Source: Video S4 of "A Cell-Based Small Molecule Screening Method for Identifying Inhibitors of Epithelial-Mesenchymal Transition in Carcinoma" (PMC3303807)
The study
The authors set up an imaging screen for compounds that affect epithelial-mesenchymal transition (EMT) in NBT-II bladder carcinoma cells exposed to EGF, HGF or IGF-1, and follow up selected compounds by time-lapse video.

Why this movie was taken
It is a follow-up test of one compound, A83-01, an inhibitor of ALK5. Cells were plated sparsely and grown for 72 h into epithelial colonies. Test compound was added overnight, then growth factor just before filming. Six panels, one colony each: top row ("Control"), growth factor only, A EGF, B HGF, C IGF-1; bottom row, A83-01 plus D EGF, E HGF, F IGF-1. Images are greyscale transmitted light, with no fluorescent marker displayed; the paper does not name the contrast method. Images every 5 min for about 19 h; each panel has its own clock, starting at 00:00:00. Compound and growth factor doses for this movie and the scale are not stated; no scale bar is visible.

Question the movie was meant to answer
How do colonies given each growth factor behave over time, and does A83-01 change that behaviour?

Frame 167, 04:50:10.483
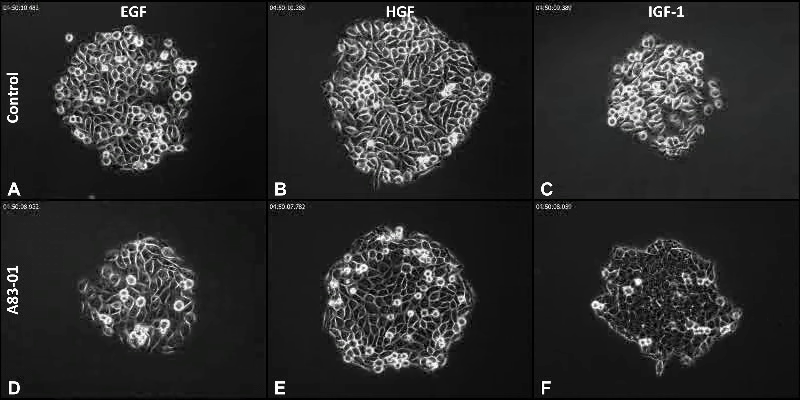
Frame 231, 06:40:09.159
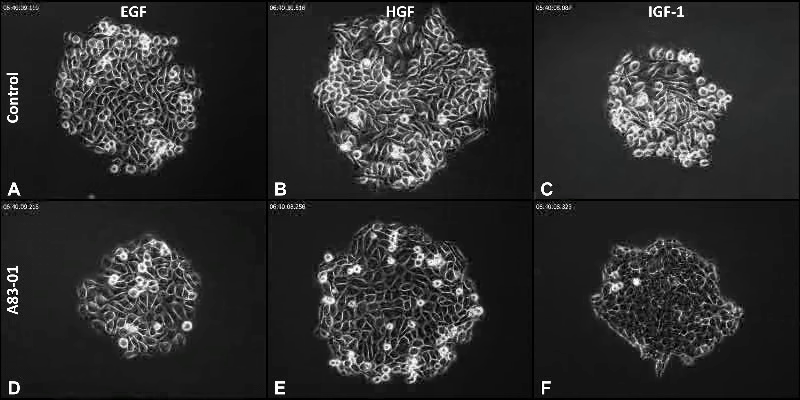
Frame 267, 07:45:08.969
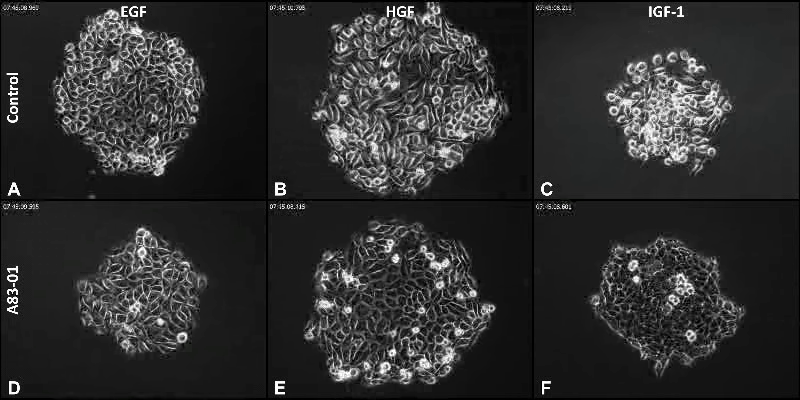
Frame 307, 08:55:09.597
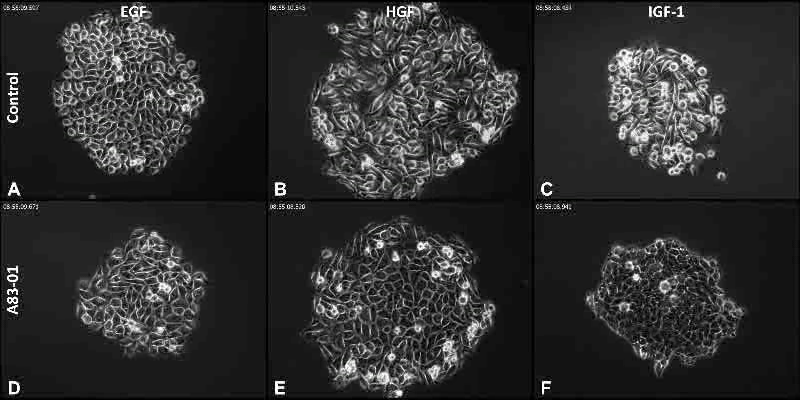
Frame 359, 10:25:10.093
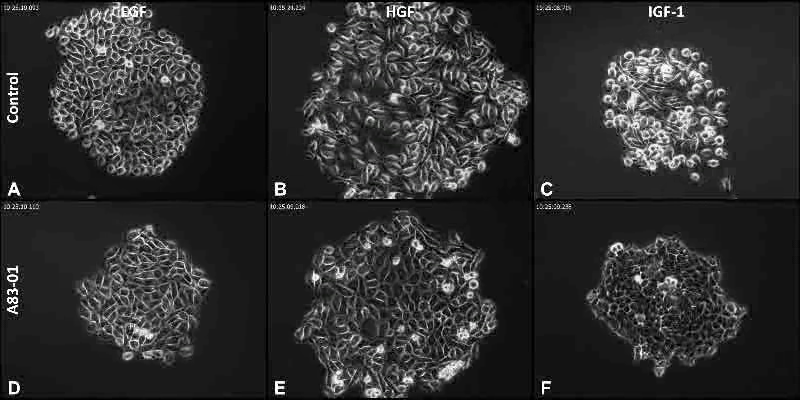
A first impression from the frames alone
With A83-01, the HGF colony spreads greatly without its cells separating. The treated colony reaches 1.4 times its start by 04:50 (control about 1.2) and at least 2.6 times by the end, with large flat cells meeting along continuous borders. Its control breaks into short, separate crescents. HGF-driven cell spreading and junction loss are usually treated as one scattering programme, and here they appear to come apart. Inference: ALK5 or a related target may be needed mainly for junction loss. Unequal starting density and a single colony each are the main weaknesses.

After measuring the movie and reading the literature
Drug-treated HGF colony expands but stays joined
In the one colony filmed with the scattering factor HGF plus the ALK5 inhibitor A83-01, the edge moved outward about as fast as in five colonies given HGF alone, yet its cells mostly stayed joined in a sheet instead of breaking apart.

HGF makes NBT-II colonies spread and then fall apart. Does A83-01 separate those steps? In the single treated colony filmed, yes by eye and by most measures. The cause is untested: there are no replicates, no stated dose, no ALK5 knockdown and no junction imaging of this colony.

The treated colony reaches 1.41 times its starting area at 04:50 and at least 2.87 times by the end. Its control reaches 1.19 at 04:50, but starts 43% larger. Measured as edge advance over 2-8 h, the treated colony moves 3.5 px/h against 2.2-3.35 in five HGF-only colonies, and an HGF-only colony of similar size expands equally. A83-01 therefore did not slow early expansion here. That expansion depends on HGF signalling: with a c-Met inhibitor the edge moves 0.98 px/h, and A83-01 colonies given EGF or IGF-1 move 1.1 and 0.6. The IGF-1 control was itself slow, at 0.9.

The treated cells mostly stay joined. Late in the film this colony has fewer broken outlines, more enclosed cells and a more persistent pattern than all five HGF-only colonies, and fewer bare patches, though by a narrow margin over two of them. Some results go the other way. The outline measure fails on a visibly joined A83-01+IGF-1 colony; it does not separate treated from control at 4-5 h; and the control starts with more enclosed cells. An earlier setting separated panels poorly.

For ALK5 as the cause: five ALK5 inhibitors reduce HGF dispersion, and A83-01 restores E-cadherin under HGF. Against: PI3K and Src inhibitor colonies also expand without bare gaps, although the PI3K colony's outlines score no better than HGF alone. A partial block of one programme, or overnight strengthening of contacts before HGF, fits about as well.

The paper says the ALK5 compound was "inhibiting migration induced by all three growth factors". This one colony qualifies that for early HGF expansion. The screen's large fall in 24 h dispersion still stands; I infer that later single-cell dispersal is what is blocked, but the control leaves the field before this can be tested.

Splitting spreading from dissociation is known: PAK6 loss keeps HGF-treated colonies joined, and HGF expands MDCK islands as sheets. A screen for separate inhibitors of the two could not be opened. What remains new is the ALK5-inhibitor case, in one colony. The decisive test is density-matched replicates with a dose series, ALK5 knockdown and junction imaging.

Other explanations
1. Incomplete block of one scattering programme, with spreading needing less signal than junction loss (about 40%, overlaps with the main account). For: dose unstated; A83-01 IC50 is higher for HGF than EGF (130 against 69 nM). Against: screen responses plateau near the c-Met inhibitor floor at high dose. Not excluded.
2. A general effect of weakening downstream signals rather than ALK5 (about 35%). For: PI3K and Src inhibitor colonies also expand without bare gaps (37 for PI3K gaps). Against: five ALK5 inhibitors share the dispersion effect; the PI3K colony's outline scores are no better than HGF alone.
3. Overnight A83-01 strengthens contacts before HGF arrives (about 40%, compatible with the main account). For: E starts with persistent texture (0.64 against 0.30 in B). Against: joined starts did not protect two HGF-only colonies.
4. Starting size or crowding artefact (about 20%). For: B is larger; E has a packed core and many round cells that may flatten. Against: the S2 HGF-only colony of similar size expands equally but separates; compact panel F expands only 1.45x.
5. Growth only (about 5%). Against: panels D and F and the c-Met-inhibited colony expand far less.
6. Focus, compression or contrast artefact (below 5%). For: B is blurrier late. Against: separation is seen in 5 of 5 HGF-only colonies.

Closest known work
Nearest opened outside the source: PMC4059965 (passages). PAK6 knockdown leaves HGF-treated DU145 colonies joined, so dissociation has its own requirement. Same kind of split; different gene and cells, and no ALK5. What is left as new: ALK5 inhibitor A83-01 with HGF, with outward expansion measured at HGF-only speed while joined, in one colony.
PMC3303807 (source, opened): same cells and drug, reduced HGF dispersion and restored E-cadherin; lacks the separation of expansion from junction loss.
PMC5379206 (opened, passages): HGF makes confluent MDCK islands expand faster as a sheet, mainly by larger cells. Different cause (confluent island), no inhibitor.
PMC5588157 (Loerke 2012; not readable; title from the reference list): separate inhibitors of motility and cell-cell dissociation in epithelial scattering. Probably the closest in kind; whether it tests ALK5 inhibitors is unknown.
PMC3680921 (abstract opening only): lack of TGF-beta signalling promotes collective cancer cell invasion, through stroma.
PMC3538754 (abstract opening only): MEK and p38 inhibitors act on different steps of heregulin scattering in MCF7.

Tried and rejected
Claim that the treated colony spreads more than control: dropped after comparing edge advance and a colony of similar size. Outline network at 28% coverage: separated panels poorly; 34% averaged over several frames was used instead, a setting chosen after seeing the first result, and it still misses visibly joined panel F. Automated cell density as cell area: not trusted. S1 as a replicate HGF control: rejected, same recording as S4 panel B (correlation 1.0, 0.96, 0.95). Late area comparison of B and E: both leave the field. The PI3K colony as a second clearly joined case: narrowed, because its outline scores match HGF-only. S3 not opened (limit of five).

